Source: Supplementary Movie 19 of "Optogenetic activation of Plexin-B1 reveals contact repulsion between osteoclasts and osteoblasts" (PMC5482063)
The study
The authors built optoPlexin, a light-controlled version of the receptor Plexin-B1 (Cry2, a fluorescent protein and the Plexin-B1 intracellular domain). Blue light is meant to bring it to the plasma membrane, where a partner, CIB-CAAX, is anchored. They switch it on in small parts of living cells and follow cell shape and signalling proteins.

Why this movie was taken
It follows β-Pix, an activator of the GTPases Cdc42 and Rac1, during local optoPlexin activation in a cultured mouse MC3T3-E1 cell. TIRF microscopy images proteins close to the coverslip. Left: mCherry-optoPlexin in pseudocolour, scale 1.0 (dark) to 8.0 (red). Right: mVenus-β-Pix in inverted grey, so darker means more signal. The magenta circle, absent in the first frame, most likely marks the spot lit with 440 nm pulses (about 5 µm wide). The clock (min:s) runs from -01:30 to 05:10, about 10 s per frame; zero is probably the start of illumination. The scale bar is unlabelled, probably 10 µm.

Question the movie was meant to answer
Does lighting one spot change the distribution of β-Pix or the shape of the cell, and if so where and when?

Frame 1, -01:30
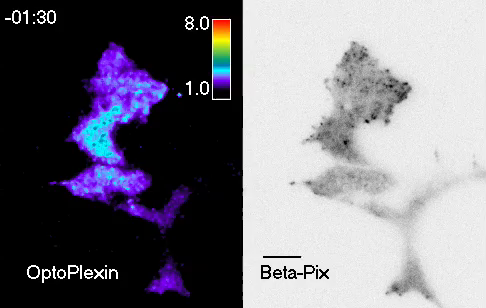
Plexin-B1 is the receptor through which osteoblasts sense Sema4D, a signal that osteoclasts express in bone. In other work its intracellular domain activates RhoA through PDZ-RhoGEF and LARG and acts as a GAP on Ras-family GTPases (PMC4138210), both of which can change contractility and adhesion. OptoPlexin keeps that domain but replaces ligand control with Cry2, so it should stay mostly cytosolic until blue light lets it bind CIB-CAAX at the plasma membrane. β-Pix works on the other side of the Rho-family balance, loading Cdc42 and Rac1 with GTP, and is known to reach nascent contacts and focal adhesions through GIT and paxillin (PMC5289939). The experiment asks whether one patch of membrane-bound plexin changes β-Pix or cell shape locally.

The cell has not yet been lit. OptoPlexin is low on its scale and spread throughout, without a focal patch; its higher level in the cell's curved middle probably reflects more cytoplasm within TIRF range. β-Pix combines a diffuse pool with puncta concentrated along margins and in the pointed corner, which are probably adhesions, though no adhesion marker confirms it. The gaps between lobes may be regions lifted off the coverslip, or boundaries between neighbouring cells.

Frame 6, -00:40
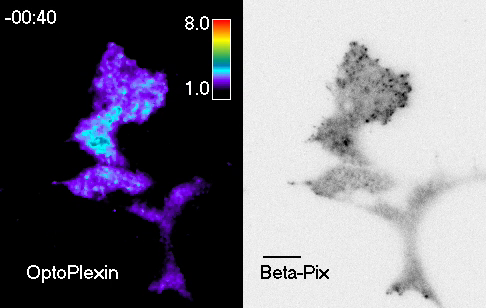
The cell is remodelling its edge before any light spot appears, so this is its baseline motility. The pointed corner broadens into a blunt, rounded front, and the margin toward the concave bay fills out by about 2.5 µm, enlarging this lobe by roughly a quarter. β-Pix puncta spread out along the new front without becoming clearly more numerous, and become more distinct at the upper tip. A likely reading is that the cell is spreading there while adhesions turn over and new ones form near the edge; in other cells such adhesions recruit β-Pix through GIT and paxillin and can sustain Rac1/Cdc42-driven protrusion. The movie doesn't show whether β-Pix drives the spreading or follows it.

On the opposite flank, a small pointed protrusion from the cell's middle draws in by about 1 µm, so the cell is gaining ground on one side while losing it on the other.

OptoPlexin stays low and forms no focal patch, so membrane recruitment is not an evident cause, although its level under the new front creeps up from about 2.3 to 2.8 as the lobe spreads. Behind the cell body, the branch that reaches sideways from the tail junction roughly doubles in both optoPlexin and β-Pix; a shared rise suggests that it is settling closer to the coverslip, rather than selective recruitment of either protein.

Later protrusion or new β-Pix puncta must therefore be judged against edges that were already active.

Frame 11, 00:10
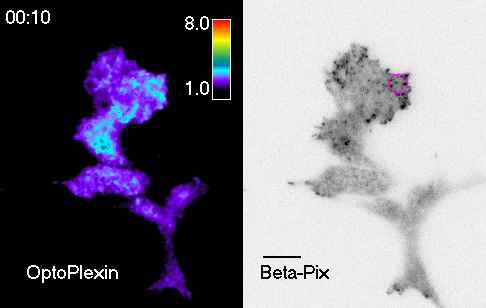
The cell may just be starting to move optoPlexin onto the plasma membrane at the blunt front, but this is not yet separable from baseline. The light spot appears there at 00:00, and by 00:10 optoPlexin has reached about 3 in and around it while the upper lobe stays near 2. Cry2 binds CIB within seconds of blue light in other systems, so the timing would fit early capture of cytosolic optoPlexin by CIB-CAAX. However, the front had already climbed to about 2.9 before the light, and it is still no higher than the cell's middle.

β-Pix has not clearly responded. Its puncta persist along the lit front, and that edge neither retracts nor advances noticeably. Any RhoA or Ras-family signalling from the plexin domain would have had only seconds to act.

The flank of the upper lobe facing away from the spot spreads outward and gains β-Pix puncta. This starts around -00:20, before the light, so it is probably continued spontaneous spreading with new adhesions, not a distant effect of plexin. Elsewhere the unlit cell was giving ground: the upper lobe's tip slips back slightly up to 00:00, and the pointed protrusion opposite the bay has withdrawn by another 1.5 µm or so to a small stub. These are the starting states against which any later growth there should be judged.

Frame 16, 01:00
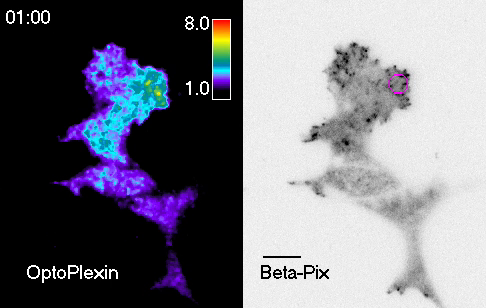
OptoPlexin is now clearly being captured on the membrane around the lit front. It climbs over successive frames from about 3 to above 4 on its scale, above the rest of the cell. β-Pix inside the spot does not rise with it, so closer contact with the coverslip is an unlikely cause; this firms up the provisional reading at 00:10. OptoPlexin also rises more weakly through the cell's middle, probably because activated Cry2 or lipid-anchored complexes diffuse out of the spot, or because blue light scatters.

Plexin does not yet make the lit lobe collapse. The lobe's upper edge, right beside the spot, advances about 1 µm from 00:20 and gains β-Pix puncta, so it is still protruding and probably forming adhesions under rising optoPlexin. Only along the bay-facing side does β-Pix thin, where several puncta fade and the margin draws back slightly. Plexin signalling may be starting to act there, but ordinary turnover could do the same.

Across the cell's middle, on the side away from the bay, the pointed protrusion that had been retracting until the light came on reverses at about 00:30 and extends some 2.5 µm, with dense β-Pix puncta at its tip. The switch from retraction to growth soon after illumination suggests that the cell is redirecting protrusion away from plexin, though such reversals also occur spontaneously.

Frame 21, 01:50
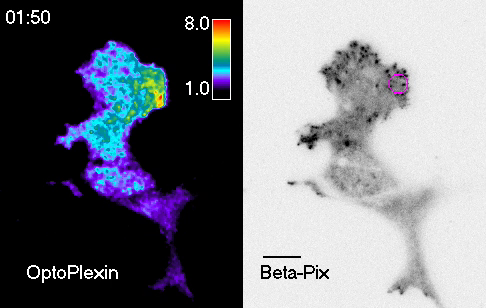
OptoPlexin keeps accumulating on the membrane of the lit lobe, from about 4 to above 5 within the spot, with a peak near 7 at the bay-facing corner by 01:40-01:50. That peak lies nearly 4 µm from the spot centre, so captured complexes probably spread and collect along the edge, or membrane folds up there. The upper lobe and middle gain optoPlexin more weakly, so activation is graded rather than confined.

The lit lobe responds unevenly. At the bay-facing corner, where optoPlexin peaks, β-Pix puncta become fewer and fainter only from about 01:40, and the corner draws back by about 0.5 µm, which fits plexin-linked loss of β-Pix and perhaps contraction through RhoA. Inside the spot β-Pix is unchanged, and the lobe's upper edge still gains puncta and moves out by another 0.6 µm. The lobe is at its largest near 01:20, so plexin has so far slowed spreading locally rather than reversed it throughout.

On the opposite side, the protrusion lengthens by about 1.5 µm and broadens into a blunt tip packed with β-Pix, and the upper lobe's far flank spreads with more puncta. The cell may be shifting its protrusive activity away from plexin. On that same flank farther back, a slender side arm thins and loses its visible optoPlexin link to the body while its β-Pix-rich tip stays put, probably because the connecting part lifts off the coverslip or the body pulls away from it.

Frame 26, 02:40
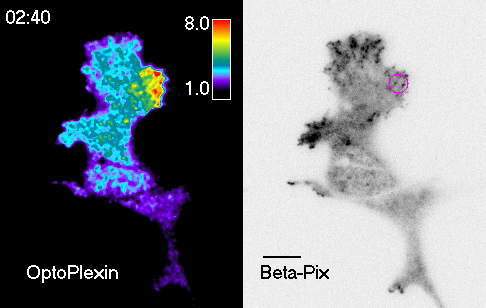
The lit lobe now turns from spreading to withdrawal as optoPlexin builds up, reaching about 6-8 along most of its outer rim. β-Pix begins to fall inside the spot after about 02:10, by about a fifth by 02:40, and the upper-edge puncta that had kept increasing until then become fewer and weaker. Both the puncta and the diffuse pool decline, while β-Pix in the rest of the cell holds or rises, so bleaching is not the cause. Plexin may be dissolving adhesions, but β-Pix also normally gives way as RhoA and myosin mature them: in other cells it marks nascent contacts and limits maturation (PMC5289939), and in the study's paxillin movie (Supplementary Movie 20) compact paxillin plaques persist along a narrowing lit lobe. The outer rim barely moves, but the bay-facing corner and the shoulder joining the upper lobe each draw in by about 1 µm or less, leaving a notch.

The cell's protrusion concentrates elsewhere. The upper lobe advances roughly 2 µm and broadens into a blunt front with dense β-Pix clusters, while its far flank loses puncta and pulls in slightly. The opposite protrusion widens and stays rich in β-Pix. Freed β-Pix or Rac/Cdc42 activity may feed these fronts, though both were protruding before this loss began.

The side arm touches the body again in optoPlexin, so the earlier loss was probably a thin connection lifting or dimming, not retraction of its tip.

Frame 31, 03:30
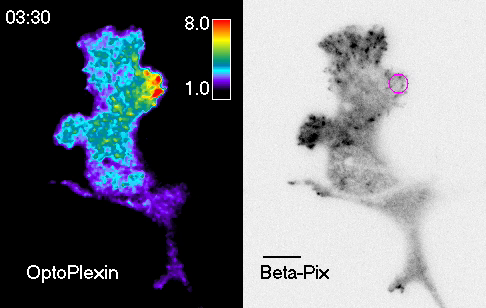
The lit lobe is now visibly contracting, together with its loss of β-Pix. The bay-facing corner rounds off and withdraws about 1.6 µm, the shoulder toward the upper lobe draws in by a similar distance, and the lobe loses about a seventh of its contact area. The outer tip moves much less, by about 0.5 µm from roughly 02:50. Fine, β-Pix-bearing threads remain outside the withdrawn corner, probably retraction fibres still anchored to the coverslip. β-Pix inside the spot falls by more than a third, leaving only faint puncta, so depletion and withdrawal run side by side rather than one after the other.

OptoPlexin in the spot rises only slowly now, at about 6-8, but the brightest parts reach the top of the display scale, so true membrane recruitment may still be increasing. Its peaks settle near the spot as the lobe shrinks, while the bay-facing corner falls back toward 4-5. Outward diffusion and Cry2-CIB dissociation probably balance part of the capture.

The cell keeps protruding elsewhere. The upper lobe advances about another 1.5-2 µm and flares, its dense β-Pix moving forward with the front while puncta behind it fade, as expected if adhesions form at the edge and dissolve behind it. The opposite protrusion rounds into a β-Pix-packed paddle, mostly around 03:20. This fits redirection away from plexin, but pre-existing motility could produce the same pattern.

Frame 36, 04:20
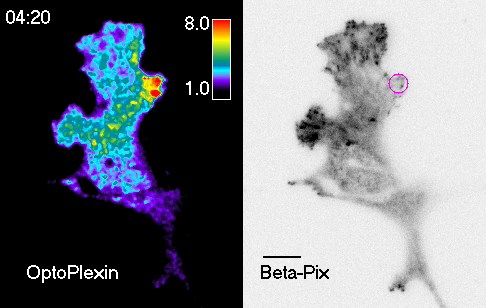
The lit lobe keeps contracting into a narrow knob, but more slowly. Its bay-facing side and the notch toward the upper lobe each draw in by about another 1 µm, while its outer tip slips by only a few tenths of a micrometre. OptoPlexin in the knob stays at about 6-8, increasingly at the top of its scale. β-Pix reaches its floor there, at about half its level when the light came on, and faint β-Pix-bearing threads mark where the withdrawn edge had been. RhoA-driven myosin pulling on the sides of a still-anchored tip would explain this shape; this movie has no RhoA or myosin marker, but in the study's companion movie of myosin light chain (Supplementary Movie 16) myosin gathers around the lit edge of another cell as it retracts.

Away from the spot, optoPlexin rises slightly in the cell's middle but not in the lower body, so weak recruitment is spreading little farther.

Protrusion continues elsewhere but halts in the upper lobe, which advances about 1.5-2 µm by 04:00 and then stalls or slips back slightly. Its large β-Pix clusters give way to small puncta at the rim and streaks behind, probably adhesions turning over. The opposite paddle fans out farther, mainly toward the upper lobe, with β-Pix in radial streaks.

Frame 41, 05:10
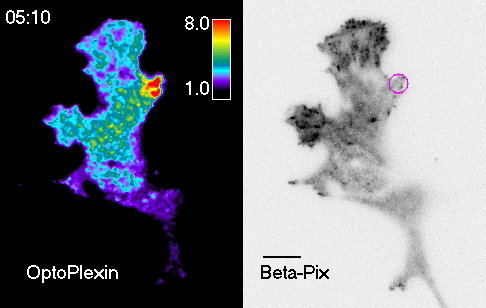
The lit lobe has stopped contracting and holds as a small knob. Its contact area is unchanged since 04:20 and its outer tip stays in place within the movie's jitter, although optoPlexin keeps filling the knob, with about half of the spot now at the top of the display scale. β-Pix remains far below its starting level but recovers slightly inside the knob, and a few puncta reappear along the bay-facing edge. Remaining adhesions probably now balance the pull, or the contractile response has run its course; the movie can't tell which.

The cell protrudes most vigorously on the opposite side. The paddle pushes out about 2.5 µm around 05:00 and forms small points filled with β-Pix, consistent with Cdc42/Rac1 activity there. The upper lobe advances little; instead its front fills in and rounds, with β-Pix along the rim and in streaks behind.

The side arm joins the body through a broader web, while the thin strand running from it toward the tail junction fades in both proteins, as expected if that strand lifts off or withdraws. At the far end of the tail both proteins also dim, whereas the narrow rear strand leading to it keeps its β-Pix.

Overall, lighting one edge precedes local β-Pix loss and contraction of that lobe into a knob. Redirected protrusion remains suggestive: the opposite flank switched from retraction to growth soon after illumination, but the upper lobe's flank was already spreading and there is no unlit control.

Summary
Plexin-B1's intracellular domain can, in other work, activate RhoA and restrain Ras-family GTPases (PMC4138210), whereas β-Pix activates Rac1 and Cdc42. Blue light lets Cry2 bind CIB-CAAX, placing this domain on the membrane.

From -01:30 to 00:00 the cell already remodels: its pointed corner becomes a blunt front rich in β-Pix puncta, while a small protrusion on the opposite flank retracts. After 00:00 the lit front captures optoPlexin, clearly by 01:00 and to about 6-8 by 02:40, with weaker recruitment across the body. The lit lobe responds in two phases. Until about 01:40 its upper edge still advances by almost 2 µm and gains β-Pix puncta, with only the bay-facing side thinning. From about 02:10 β-Pix falls in the spot, to about half by 03:40, while the lobe's sides draw in by roughly 3 µm, mostly between 02:10 and 04:10, leaving a knob whose tip has slipped by less than 1 µm. The knob then holds to 05:10. RhoA-driven contraction, with adhesions either dissolving or maturing, would explain this.

Meanwhile the upper lobe advances, mainly between 01:50 and 04:00. The opposite protrusion reverses from retraction to growth at about 00:30 and becomes a β-Pix-packed paddle still extending at 05:10.

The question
Yes at the lit edge, with partial support for causation. β-Pix decreases where optoPlexin accumulates: compare 01:50, with many puncta in and above the spot, with 02:40, when they are thinning, and 03:30, with only faint ones. Shape changes in parallel: the lobe is largest near 01:20, shrinks fastest between about 02:40 and 03:40, and has lost nearly a third of its area by 04:10.

Elsewhere, β-Pix concentrates in the upper lobe and opposite paddle as they protrude (00:30 to 05:10). Redirection is supported by the reversal of the opposite flank, but is uncertain because both regions carried β-Pix before illumination and the upper lobe's flank was already spreading. The movie answers partly: place and timing are clear, but one cell without an unlit or signalling-dead control can't establish cause.

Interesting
1. The lit lobe protrudes for over a minute while optoPlexin rises, and β-Pix loss and withdrawal begin together once it exceeds about 5. Plexin may need a threshold density, or RhoA and myosin may take a minute or two to build up; in the study's companion movie myosin light chain gathers at a lit, retracting edge (Supplementary Movie 16). High confidence in the delay, low in mechanism. Test: image a RhoA sensor and paxillin with β-Pix, with or without ROCK inhibition. Paxillin matters because plaques persist along a narrowing lit lobe in Supplementary Movie 20, so β-Pix loss need not mean adhesion loss.

2. The paddle keeps dense β-Pix while its optoPlexin rises to about 2-3. This level may lie below the threshold, or local Rac/Cdc42 activity may override plexin. Low to moderate confidence, since TIRF signal doesn't separate membrane-bound from cytosolic optoPlexin. Test: grade light doses and illuminate the paddle.

3. By 05:10 optoPlexin is patchy in the rear strand and nearly gone from the tail. β-Pix is unchanged in the strand and falls by about 40% in the tail. Membrane capture at the front may drain a shared cytosolic pool; in the tail, lifting off the coverslip would dim both proteins, and the display cutoff exaggerates the optoPlexin loss. Low confidence. Test: compare with a cytosolic reference fluorophore and with cells lacking CIB-CAAX.

